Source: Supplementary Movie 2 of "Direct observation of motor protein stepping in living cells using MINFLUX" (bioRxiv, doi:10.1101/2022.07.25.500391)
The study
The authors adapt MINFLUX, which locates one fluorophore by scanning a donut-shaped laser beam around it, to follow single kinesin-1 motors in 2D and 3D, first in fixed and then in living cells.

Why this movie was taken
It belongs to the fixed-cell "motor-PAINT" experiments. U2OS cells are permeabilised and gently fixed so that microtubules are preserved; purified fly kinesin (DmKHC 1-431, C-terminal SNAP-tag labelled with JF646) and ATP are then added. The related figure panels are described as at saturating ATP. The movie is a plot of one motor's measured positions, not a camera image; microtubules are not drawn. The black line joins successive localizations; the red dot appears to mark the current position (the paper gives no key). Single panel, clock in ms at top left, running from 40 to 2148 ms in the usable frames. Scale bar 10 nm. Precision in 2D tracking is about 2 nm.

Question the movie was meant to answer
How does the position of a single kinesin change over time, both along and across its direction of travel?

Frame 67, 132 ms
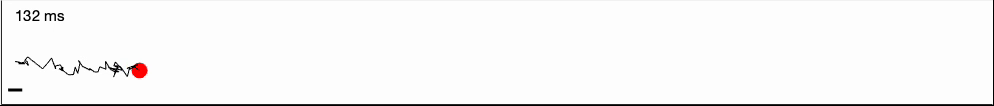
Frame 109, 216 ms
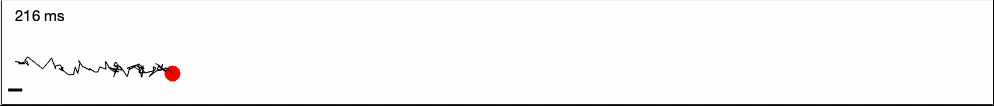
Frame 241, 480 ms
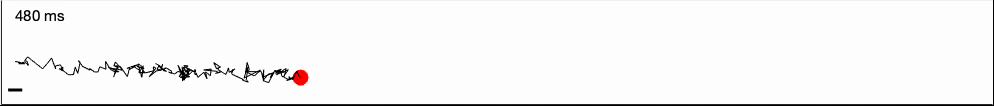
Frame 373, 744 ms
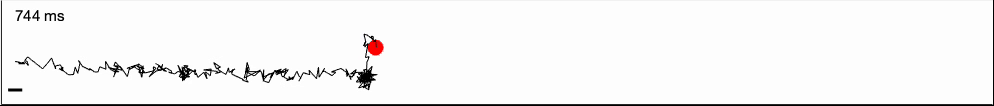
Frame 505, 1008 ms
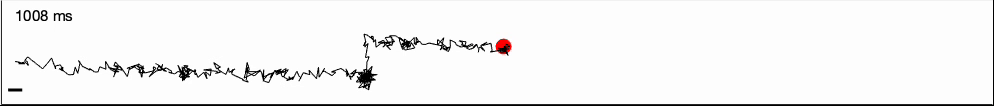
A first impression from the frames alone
Long stall, then a fast sideways crossing of about 26 nm, then walking resumes in the same direction. Seen: the dye stays in one compact knot from about 544 ms to just after 704 ms. By 744 ms it lies 25-30 nm to one side, having passed through a few intermediate positions, and it then walks on along a roughly parallel path. Known: protofilaments are 5-6 nm apart, a microtubule is about 25 nm wide, and kinesin-1 usually follows one protofilament. Purified-microtubule work reports sideshifts of up to 26 nm (PMC11009101). Inference: the crossing is too large for ordinary stalk wander and probably too fast for a series of ordinary sidesteps. Release and rebinding on the far side of the same microtubule, or transfer to a parallel neighbour, would let a blocked motor keep going. The stall coming first suggests a link with blockage, but this is one event.

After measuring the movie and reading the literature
Paused motor hops sideways, then walks on
In one track, a single kinesin motor paused for about 0.17 s, moved about 25 nm sideways in roughly 10-20 ms without advancing, and walked on in the same direction; the source paper already plots this very hop and labels it 25 nm.

Tests that could not be run come first. The movie shows one motor, no microtubules, no height and no brightness, and no known obstacle was added. So neither the cause of the pause nor the route of the hop can be tested here.

What is seen is one event in one track. The motor walks about 246 nm at 360 nm/s, makes no net progress from about 544 to 708 ms, moves sideways, and walks on in the same direction. The crossing passes through several intermediate positions while x changes by less than 3 nm; a fitted curve gives 26.7 nm with a 10-90% time of about 8 ms, near the sampling limit. The settled shift is 25 nm from the knot, or 23 nm from the earlier path. Resampled noise never exceeds 7 nm.

The hop is too quick for four or five independent sidesteps at this motor's stepping rate, although beam recentring lag could add false intermediates (inference). Two readings remain. The motor may have loosened its grip and re-engaged on another protofilament of the same microtubule, as the MINSTED study proposes for shifts up to 26 nm. Or it may have moved to a neighbouring microtubule: the legend allows this, and Fig. 3D marks two tracks changing microtubules in the same assay, though at crossings. I put these at about 50% and 38%.

The stall link is weak. The two largest shifts both follow slow stretches, but about a fifth of all windows are that slow, so both by chance has probability near 0.04, found after the fact. In Fig. 1F-G some knots have no hop and some hops no knot (by eye). The MINSTED study saw no longer wait before switches, and small protein obstacles elsewhere made kinesin detach without long pauses. These count against blockage as a simple explanation.

Two low-ATP fixed-cell tracks, S3 and S4, have no comparable hop, at most 9 nm: 0 of 2. The live-cell S6 track has 28-31 nm shifts amid backward runs, with another label, and is not counted.

The finding is not new. Fig. 1G shows this exact track labelled 25 nm and 12 nm, and the text says side-stepping comes 'often after stalling, possibly to circumvent road blocks'. What is added is a crossing time and lack of advance in a single case. A 5 nm forward excursion within the stall does not stand out once correlation is allowed for, and a second stall wanders as much. Verdict: real, mechanism undecided, already reported.

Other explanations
1. Transfer to a neighbouring microtubule (about 38%): for, the legend names 'neighboring MTs or protofilaments' and Fig. 3D marks two motor-PAINT tracks switching microtubules, one with a dense knot at the switch by eye; against, those are crossing filaments with a change of direction, whereas this path stays nearly parallel. 2. Rapid series of single sidesteps (about 4%): for, intermediate positions; against, four or five in 16 ms at 22-27 ms waiting times has probability 0.0004-0.007 (three: 0.02-0.04). 3. Takeover by a second labelled motor, or movement of the microtubule itself (about 5%): against takeover, same x and intermediates; filament movement cannot be tested. 4. Drift or localization fault (about 2%): against, stabilised to under 1 nm and the shift persists for hundreds of ms. Recentring lag could still create some intermediates. 5. Stalk wander or asymmetric label (about 1%): paper's zigzag is 3-6 nm; S3-S4 reach at most 9 nm.

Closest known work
The source preprint (10.1101/2022.07.25.500391): opened; plots and labels this same event, and offers the same blockage idea. Nothing of the main finding is left as new. PMC11009101 (MINSTED, opened): nearest other paper; kinesin-1 shifts up to 26 nm, read as detachment and re-engagement, 12 switches in 779 steps; differs in that the wait before a switch was not longer (median 20 ms), against about 165 ms here. PMC6783262 (passages opened): single kinesins mostly fail to pass obstacles; pauses may be detachment and reattachment nearby; small protein obstacles made them detach without extended pauses, which counts against a simple blocked-motor reading. PMC11136979 (passages opened): MINFLUX in fixed neurites; no such jump in the passages read. PMC4423065 (Schneider 2015): could not be opened, known only as cited in checks. PMC7732724: listing only.

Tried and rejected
Scale mismatch between movie and Fig. 1G: first path is 246 nm in the movie and about 184 nm in the figure, but jump-to-second-knot distance agrees (113-114 nm), so the figure probably crops the ends (read by eye). Duplicate frames: none. Noise alone: at most 6.8 nm. Hop without comparable cases in S3 or S4, though their ATP differs. The 5 nm excursion as a distinct step: p = 0.00 when samples are shuffled but 0.02 with correlation kept, and 5.2 nm in the second stall, so not kept as a finding. Stall-to-hop link: only weak; my automatic stall windows overlap the hop itself, so they were not used to count hops per stall.

